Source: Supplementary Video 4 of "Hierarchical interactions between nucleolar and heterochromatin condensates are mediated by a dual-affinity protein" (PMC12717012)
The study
The authors use live imaging, genetics and simulations in Drosophila melanogaster embryos and cultured cells to study how two large nuclear condensates, the nucleolus and pericentromeric heterochromatin, are arranged relative to each other.

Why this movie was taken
It is one of a series covering successive nuclear cycles (13 to 17) of normal embryogenesis; this one covers cycle 15, after the blastoderm stage, when divisions are no longer synchronous. A live embryo carries two transgenes: RFP-Fibrillarin, a nucleolar protein (shown green), and GFP-HP1a, a heterochromatin protein (shown magenta). The displayed colours do not match the fluorophore names. There is no separate marker for the nuclear edge. Single panel, a small cropped field; parts of neighbouring nuclei may enter it. Each frame is a maximum intensity projection of a confocal (Airyscan) z-stack. The printed clock runs from 0 to 74 min, apparently about 2 min per distinct frame; time zero is probably mitotic exit, but this is not stated for the movie. Scale bar 1 µm.

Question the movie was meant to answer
How are the HP1a and Fibrillarin signals distributed within a nucleus, in shape and relative position, over the course of this cycle?

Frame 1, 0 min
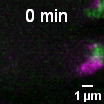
Two large condensates share the nucleus here. Pericentromeric heterochromatin is satellite-rich DNA carrying H3K9 methylation, bound and compacted by HP1a. The nucleolus forms around transcribed ribosomal DNA, where Fibrillarin helps process and methylate pre-rRNA. In Drosophila the rDNA arrays lie within the pericentromeric heterochromatin of the X and Y, so the two bodies are tethered by the same chromosomes yet remain distinct. In other work, mitosis dissolves the nucleolus and releases much HP1a from chromatin, so each cycle must rebuild both. The movie asks what shapes and contacts they adopt as cycle 15 proceeds.

At the start, a nucleus caught at the edge of the field already has both condensates. HP1a fills a compact domain about 2 µm long, with a smaller patch apart from it, and the Fibrillarin body sits between them, touching both. The signals mix only at the borders, and since this is a projection, some of that overlap may be stacking in depth. A neighbouring nucleus also has adjoining HP1a and Fibrillarin. Such well-formed bodies do not look like a nucleus just leaving mitosis, so these nuclei may be at another stage, as asynchronous division allows. The middle of the field holds no condensate, but it is not empty: HP1a and Fibrillarin are both weakly and evenly present there with no nuclear outline, as expected of a cell in mitosis with both proteins dispersed.

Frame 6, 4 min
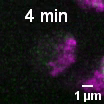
A new nucleus is building its heterochromatin domain before its nucleolus. At 2 min HP1a appears as a dim band about 3 µm long in the centre of the field, and by 4 min it has brightened and grown into a crescent roughly 4 µm long with a denser spot at one end. Fibrillarin is only a faint haze on the crescent's inner side, with no compact body. This fits a nucleus just out of mitosis, in which HP1a is probably rebinding H3K9-methylated satellites while imported Fibrillarin has yet to gather at the rDNA. The one-sided crescent probably reflects pericentromeres still clustered at one pole after anaphase (the Rabl arrangement), rather than a shape imposed by a nucleolus, since none is visible. Both proteins were already faintly dispersed here at 0 min, which favours reassembly over a finished nucleus drifting into the imaged volume, though drift could add to the sudden appearance.

The neighbour in the lower corner shows HP1a bordering a dense Fibrillarin body at 2 min, supporting its different stage; its nucleolus then largely leaves the crop, so its loss of signal need not mean disassembly.

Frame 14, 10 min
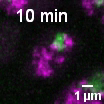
The nucleus has now assembled its nucleolus, and it did so at the end of the heterochromatin domain that held the dense HP1a spot. At 6 min Fibrillarin is only a few faint specks, the clearest beside that spot. By 8 min it is a bright compact body about 1 µm wide, and by 10 min a broader one with HP1a on two sides. The earlier nucleoplasmic haze fades meanwhile, as if dispersed Fibrillarin were being drawn in. Growth at one site fits seeding by rDNA, probably through nascent pre-rRNA, so the flanking HP1a may be X or Y heterochromatin; no marker here identifies the chromosome.

HP1a has also changed, from a smooth crescent to a lumpy main mass about 2.5 µm long, an isolated focus, and the patches against the nucleolus. Pericentromeres of different chromosomes are probably compacting separately, not yet merged. Pale borders show overlap, partly from projection, but the cores stay distinct. The lower neighbour's Fibrillarin body is visible again, supporting drift rather than disassembly.

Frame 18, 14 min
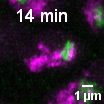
The heterochromatin is joining up into one connected domain, while the nucleolus stays at its end. At 10 min gaps separated the main HP1a mass, the isolated focus and the nucleolar patches. By 12 min HP1a bridges the main mass to the nucleolar border, and by 14 min the former focus has drawn in as well, making a brighter, nearly continuous band. Pericentromeres of different chromosomes are probably coalescing through HP1a contacts as more HP1a binds, though projection of a turning nucleus could close gaps too. Fusion is incomplete, since the band is still lumpy and a short arm ending in a focus projects from it.

The Fibrillarin body grows little, but becomes narrower and more elongated, about 1.7 µm long, with HP1a still on two sides. This persistent sandwich supports tethering through rDNA-bearing chromosomes. HP1a does not surround it. The long axis of the pair tilts as a unit, so the nucleus itself has probably rotated, and the narrowing may partly reflect that changed view.

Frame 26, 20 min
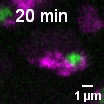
The nucleolus rounds up and settles into a cup of heterochromatin. The narrow Fibrillarin body of 14 min becomes a compact sphere about 1.1 to 1.2 µm across by 18 min and stays so at 20 min. Rounding fits a liquid-like body relaxing under surface tension once rRNA processing factors have gathered, though a turning nucleus would also alter its outline.

HP1a now borders the nucleolus on three sides, so the two-sided sandwich is becoming a partial wrap, or was an earlier view of it. At 16 min the signals overlapped strongly; by 18 min the cores were distinct again, so that mixing was probably stacking in depth. The far HP1a patch lies off the nucleolus at 16 min, but dimmer HP1a links it to the main mass beneath the nucleolus then and at 18 and 20 min, so it belongs to the same domain throughout. By 20 min the projecting arm has merged into this domain, now 4.5 to 5 µm long. The nucleolus's uncovered side faces a faint HP1a haze, probably nucleoplasm, suggesting that the heterochromatin still lies along one nuclear edge.

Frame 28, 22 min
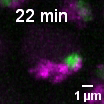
The nucleolus keeps its size and its seat at the end of the heterochromatin. The round Fibrillarin body is about 1.0 to 1.1 µm across at half its peak brightness at both 20 and 22 min, and its total signal rises only about 5%, within the fluctuation seen since 12 min. Fibrillarin gathering is therefore probably nearly complete, with further recruitment roughly balanced by exchange with the nucleoplasm. The HP1a patch on its far side now hugs it as a thin curved rim, joined beneath the nucleolus to the main domain. The contact looks more like wetting of a surface than mixing, and pale overlap is confined mostly to that rim.

The main HP1a domain remains one connected but lumpy band, with separate bright cores, so its pericentromeres have probably not fully merged. It has swung relative to the nucleolus, probably through nuclear rotation. A broad, faint HP1a haze fills the opposite side, strengthening the case that heterochromatin lies along one nuclear edge, with the nucleolus's uncovered face toward the nucleoplasm.

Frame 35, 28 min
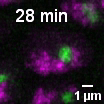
The nucleolus now sits in a notch within the heterochromatin rather than at its tip, because more HP1a lies on its far side. The thin rim of 22 and 24 min stands off as a separate strip at 26 min, and by 28 min is a broader patch linked to the main domain by dim HP1a beneath the nucleolus. This could be heterochromatin spreading around the nucleolus, or a nuclear turn exposing the rim face-on. The strong overlap at 26 min is gone by 28 min, so it was probably stacking in depth, which favours rotation as at least part of the cause.

The Fibrillarin body is now an oval of about 1.0 by 1.2 µm at half its peak brightness, with the same projected area as at 22 min, so its outline has changed but its size has not. One bright HP1a focus stays against its base, a candidate for rDNA-linked heterochromatin. Elsewhere the main mass looks looser and its bright cores have dimmed, so pericentromeres remain connected without rounding into one compact body. The nucleolus's nucleoplasmic face is still uncovered.

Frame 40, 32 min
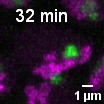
The heterochromatin stretches into a longer, more sharply defined band that cradles the nucleolus without enclosing it. At 30 min HP1a runs unbroken beneath the Fibrillarin body and up its far side, supporting the idea that the far patch belongs to the same domain. By 32 min the band spans roughly 5.5 µm, its core is brighter and the far arm is joined only weakly. HP1a may be concentrating as pericentromeres compact, but a nucleus turning edge-on would also sharpen the band.

The nucleolus shortens to a dome about 1.2 µm across, its flat base facing the HP1a. Their overlap at 30 min gives way to a narrow dim seam at 32 min, so the cores remain unmixed and that overlap was probably depth stacking.

The second Fibrillarin body under the band is probably the lower neighbour's nucleolus, not a new one: it shifts toward this nucleus, with the neighbour's HP1a following into view.

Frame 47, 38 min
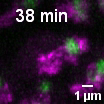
The heterochromatin gathers toward two masses, with the nucleolus held between the main mass and a smaller far patch. The domain keeps a length of about 5.5 µm, but the bridge from the main mass to the nucleolus's base dims steadily from 34 to 38 min, and by 38 min most HP1a fills a lumpy block about 2 µm across, joined to the nucleolus by a thin strand and a dim patch at its base. The two masses therefore remain one linked domain. Bright foci still stud the block, so pericentromeres are probably clustering tightly without fully blending. The far patch stands apart at 34 min, then closes in and is a bright focus pressed to the nucleolus by 38 min, as expected if rDNA-bearing chromatin holds it there. A turning nucleus could produce part of both changes.

The Fibrillarin body lengthens, then broadens, with little change in projected area. Its overlap with HP1a spreads from the base to most of the body, more likely heterochromatin lying above or below it than mixing.

The second Fibrillarin body separates from the band by 34 min and remains apart, confirming that it belongs to the neighbour.

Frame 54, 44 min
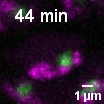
The heterochromatin settles into an arc along one side of the nucleus, with the nucleolus seated on its inner face. By 40 min a broad HP1a bridge joins the main mass to the nucleolus's base and far patch, so the two-mass arrangement at 38 min was probably partly a matter of viewing angle. By 44 min the arc spans about 5 µm with a smoothly curved outer border, while faint nucleoplasmic HP1a fills an oval region on its inner side. This strengthens the case for heterochromatin lying against the nuclear edge, though the envelope is unmarked.

The main mass loses its projecting lobes and becomes a smoother ovoid about 2.4 µm long, still grainy inside. Its pericentromeres are probably packing together, or the nucleus has turned. HP1a at the nucleolus's base brightens, and the far patch holds two foci.

The widespread overlap at 38 min recedes to the borders by 40 min, supporting depth stacking. Fibrillarin remains one compact body, its nucleoplasmic face uncovered.

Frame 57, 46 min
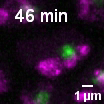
The heterochromatin keeps its arc but resolves into three linked parts: the main mass, the patch at the nucleolus's base, and the far patch. The arc still spans about 5 µm, so nothing has detached, but the bridge from main mass to base patch dims. The far patch goes from two foci to one rounder focus, standing slightly off the nucleolus and joined to the base patch by faint HP1a. Two foci may have merged, though a nuclear turn could line them up or open these gaps equally well.

The main mass is slightly shorter and rounder, about 2.2 by 1.6 µm, yet bright foci still stud a dimmer matrix. HP1a therefore remains unevenly concentrated, probably because individual satellite blocks have not blended.

Fibrillarin forms a rounder body about 1.2 µm across with a bright centre. The pale overlap is now confined to the border with the base patch, which remains the steadiest contact and so the likeliest rDNA tether. Neighbouring nuclei shift in different directions, so tissue movement probably contributes to the changing view.

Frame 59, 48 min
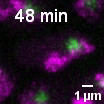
The heterochromatin closes its gaps and again forms one continuous band along the nucleolus's base. HP1a now runs from the main mass through a narrow arm to the base patch and on to the far patch, yet the band still spans about 5 µm. Rejoining within 2 min without a change in length suggests that the three parts at 46 min were linked pericentromeric domains seen from another angle, although flexible HP1a bridges could also thicken this fast. The far patch spreads from a round focus into a wedge reaching the nucleolus, which weakens the idea that its two foci had fused.

The main mass loses its smooth oval outline and becomes lobed, so its rounding was not a settled state.

The Fibrillarin body stays about 1.2 µm across but loses its single bright centre. The base patch flattens into a thin, pale seam against it, extending toward the far patch. This is closer contact or stacking in depth, since the nucleolar core stays distinct and its nucleoplasmic face remains uncovered.

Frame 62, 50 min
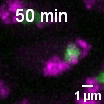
The nucleolus sinks deeper into the heterochromatin arc, so it now lies almost in line between the main mass and the far patch instead of on top of the band. The main mass has reached its lower edge, while the far patch lengthens into a curved strip following its outer side across a narrow gap. Because the arc still spans 5 to 5.5 µm, this looks more like a turn of the nucleus than chromatin newly wrapping the nucleolus.

HP1a between the base and far patches thins again, so the continuous band at 48 min was not a lasting fusion. The base patch gathers from a flat seam into a compact focus overlapping the nucleolus's lower side, moving with it as expected of an rDNA tether.

Fibrillarin spans a larger, less even body, about 1.3 by 1.6 µm. Pale overlap now reaches its interior and upper edge, probably because HP1a lies above or below it, so this enlargement need not mean growth.

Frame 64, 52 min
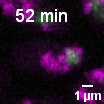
The heterochromatin and nucleolus draw into a more compact cluster, probably because the nucleus has turned so that the arc is seen partly end-on. Its span falls from over 5 to about 4 µm, and the far patch, a separate curved strip at 50 min, is now a small focus pressed to the nucleolus. Neighbouring nuclei also shift and change in view, so tissue movement is a likely driver.

The main mass opens into a lobed horseshoe about 2.6 µm across, with two arms reaching toward the nucleolus's near side. Its many foci show that the pericentromeric blocks are still linked rather than blended, even late in the recorded cycle.

The Fibrillarin body shrinks slightly to about 1.2 by 1.4 µm and dims, with pale overlap moving to its formerly uncovered upper face. Because HP1a dims too, a depth change is the simplest explanation; early loss of Fibrillarin before mitosis is possible, but one frame cannot show it.

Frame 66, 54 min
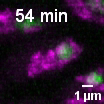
The heterochromatin opens out again into a band about 5.5 to 6 µm long and now borders most of the nucleolus. So much lengthening in 2 min, while neighbouring nuclei also shift and change in view, supports the idea that the compact cluster at 52 min was the arc seen partly end-on. The far patch spreads from a small focus into a dim, curved strip around the nucleolus's outer side, and HP1a continues beneath it to the main mass.

The main mass keeps its notch between two lobes, with bright foci in both and another near its base. This pattern surviving the turn suggests stably linked pericentromeric blocks that have not blended.

Fibrillarin forms a rounder body about 1.4 µm across and is no dimmer, which weakens the early-disassembly idea. Pale overlap covers its upper side toward the main mass, so HP1a probably lies above or below it there; the nearly complete surround could be partly projection rather than a true shell.

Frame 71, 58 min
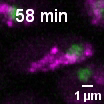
The heterochromatin now looks like a flattened cap along one side of the nucleus, with the nucleolus seated on its inner face. At 56 min the HP1a domain is broad, its main mass about 2.5 µm across, and the far patch curves as a thin strip clear of the nucleolus. By 58 min the domain is a narrow, tapering band, still about 6 µm long, with faint nucleoplasmic HP1a beyond the nucleolus. Narrowing without shortening fits a cap turning edge-on, and supports projection as the cause of the near-complete surround at 54 min; real compaction could add to it.

HP1a concentrates in a few foci, including one jutting from the band and one in the far patch, so pericentromeric blocks remain distinct. Fibrillarin brightens and looks granular at 56 min, then dims at 58 min. This fluctuation argues against steady disassembly. Overlap returns to the nucleolus's base, the recurring contact and likely rDNA tether, leaving its nucleoplasmic face uncovered.

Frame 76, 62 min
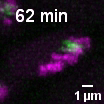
The heterochromatin first aligns into a continuous strip along one side of the nucleus, then appears to break into stepped blocks, while the nucleolus stays attached. At 60 min HP1a runs unbroken for about 5.5 µm, the jutting focus is no longer separate, and the far patch is a thick arm. Faint nucleoplasmic HP1a fills an elongated oval on the other side, again supporting heterochromatin at the nuclear edge. Fibrillarin forms a narrow oval, about 0.9 by 1.5 µm, with overlap only at its base.

By 62 min the band, about as long, is offset into two blocks plus the far arm, and Fibrillarin becomes a brighter, forked body about 1.8 µm wide. Pericentromeric blocks may be separating, but both condensates step in the same direction, so movement during the z-stack probably contributes; this is not good evidence of nucleolar fragmentation.

The lower neighbour is probably entering mitosis. At 58 min its HP1a is mostly an even haze around a compact nucleolus, by 60 min only a well-outlined haze with a few weak Fibrillarin specks, and by 62 min a fainter haze with no outline. Simple drift would not be expected to dissolve the parts in this order.

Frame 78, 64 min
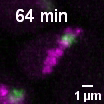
The heterochromatin is again one connected band with a single compact nucleolus, so the stepped blocks and forked Fibrillarin body at 62 min were mostly movement during the z-stack, not separation or fragmentation. HP1a still spans 5 to 5.5 µm: a straight main mass about 2.8 µm long and 1 µm wide, a narrow neck to the nucleolus's base, and the far patch beyond. Three lobes remain in the main mass, fitting linked but unblended pericentromeric blocks, though residual motion could exaggerate them.

The nucleolus, about 1.2 µm across, now lies in line between the main mass and far patch. Its outer side, away from the faint nucleoplasmic HP1a, is the less covered one. The whole band has tilted and neighbouring nuclei have shifted, so this is probably a turned view, and the "uncovered nucleoplasmic face" of earlier notes depends partly on viewing angle.

The far patch shows two parts flanking the nucleolus's far end, one a bright focus. Contact at the base persists, supporting a tether there.

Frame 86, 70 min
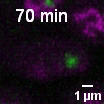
The nucleus loses most of its concentrated heterochromatin signal while its nucleolus stays compact. By 66 min the bright straight band is a dimmer arch, with the nucleolus at its crown. By 68 min it is loose patches on both sides of the nucleolus, and by 70 min only a weak HP1a patch remains in a haze filling an oval 7 to 8 µm long, probably nucleoplasm.

Fibrillarin also loses almost half its signal at 66 min, so a change of depth probably contributes to that first dimming. From 66 to 70 min, however, the two part ways: HP1a keeps fading while Fibrillarin recovers slightly into a distinct body about 1.2 µm across, now without clear HP1a contact or overlap. Neighbouring nuclei keep strong HP1a, so bleaching alone is unlikely. HP1a is probably leaving chromatin as mitosis nears: in other cells, histone H3 phosphorylation beside the methyl mark releases it. The lower neighbour lost its HP1a domain while a compact nucleolus remained at 58 min, which supports this order.

The nucleoplasmic haze does not brighten as the domain fades, so release is not seen directly, and part of the heterochromatin cap may instead have moved out of the imaged depth. No chromosome condensation or division is visible to decide.

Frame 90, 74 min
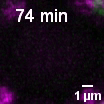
The nucleus rounds up and dismantles both condensates, most likely as it enters mitosis. At 72 min the narrow oval of HP1a haze has become a rounder, still outlined region about 6 µm across, with a weak HP1a patch and a dimmer, roughly 1 µm Fibrillarin body near opposite edges, some 4.5 µm apart. By 74 min neither body remains, and only a fainter, borderless HP1a haze fills the area, much like the state of this field at 0 min. HP1a therefore lost its concentrated signal first, mostly by 70 min, and the nucleolus followed within about 4 min.

In other cells, mitotic kinases release HP1a from chromatin, and pre-rRNA processing factors leave nucleolar chromatin early in prophase, before RNA polymerase I, as the nuclear envelope barrier fails [PMC8823707]. The vanished outline fits envelope breakdown mixing nucleoplasm with cytoplasm. Neighbours keep bright HP1a, and one keeps Fibrillarin, arguing against bleaching and fitting asynchronous division. The lower neighbour passed through the same steps at 58 to 62 min, and in the companion cycle 16 movie a nucleus ends the same way, with a round haze and faint nucleolus and then a borderless haze. This repetition makes drift an unlikely full explanation, although chromosomes and daughter nuclei are not visible.

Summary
Pericentromeric heterochromatin (satellite DNA bound by HP1a) and the nucleolus (which forms at rDNA, known to lie within X and Y heterochromatin) share chromosomes but remain separate condensates. At 0 min both proteins are faintly dispersed with no nuclear outline. HP1a appears first, as a band and then a crescent about 4 µm long at 2 to 4 min. Fibrillarin then gathers at one end of it, from a few specks at 6 min to a compact body by 8 min. This order fits rebuilding after mitosis. HP1a patches link into a nearly continuous band by 14 min, and by 18 to 20 min the band cups a rounded nucleolus about 1.1 µm across, with no clear growth of its signal after about 12 min. From 22 to 64 min the pair persists: a lumpy HP1a band or arc, usually about 5 to 5.5 µm long, stays beside one nucleolus. Most changes in its outline and overlap are probably nuclear rotation, depth stacking or motion. Concentrated HP1a fades from 66 to 70 min, the nucleus rounds up at 72 min, and Fibrillarin is gone by 74 min. Mitotic entry is the likely cause: a neighbour goes through the same steps at 58 to 62 min, and the companion cycle 16 movie ends the same way. No chromosomes or division are visible, so a contribution from drift in depth remains possible.

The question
The movie answers this partly. HP1a forms an elongated, lobed domain toward one side of the nucleus, while Fibrillarin forms one compact, roundish body against it, usually near one end. HP1a typically borders the nucleolus at its base and far side, leaving another side open (22, 46 min). The arrangement is therefore adjacent with partial wrapping, and the cores mostly stay distinct. At 54 min HP1a nearly surrounds the nucleolus, but projection could produce this, and the open side returns by 58 min. A complete shell is not established. The arrangement is clear from about 14 to 64 min; during assembly (2 to 10 min) and loss (66 to 74 min) the order of events is clearer than the geometry. Projection, rotation, one main nucleus and an unmarked envelope limit three-dimensional and peripheral claims.

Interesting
1. HP1a concentrates before Fibrillarin and is lost before it; at 72 min the residual bodies lie about 4.5 µm apart. The nucleolus may need heterochromatin contact for placement but not for brief persistence. Confidence is moderate for the order of loss, which a neighbour and the cycle 16 movie repeat, and low for the cause, because the nucleoplasmic haze does not brighten as HP1a fades here. Image many nuclei in full 3D with histone and envelope markers, then deplete HP1a acutely in interphase.

2. HP1a keeps distinct bright foci within a connected band through most of interphase, so satellite blocks may link without blending, or fusion may be too slow for this cycle. Confidence is moderate that foci persist, low on the cause. Label individual satellites, measure HP1a recovery after photobleaching, and prolong interphase.

3. The HP1a patch at the nucleolus's base is the most recurrent contact, while the far patch moves closer and away. The base may hold rDNA-linked heterochromatin, with the far patch belonging to another chromosome or another part of the same one. Confidence is low to moderate. Label rDNA and X- or Y-specific satellites, and compare embryos lacking rDNA.

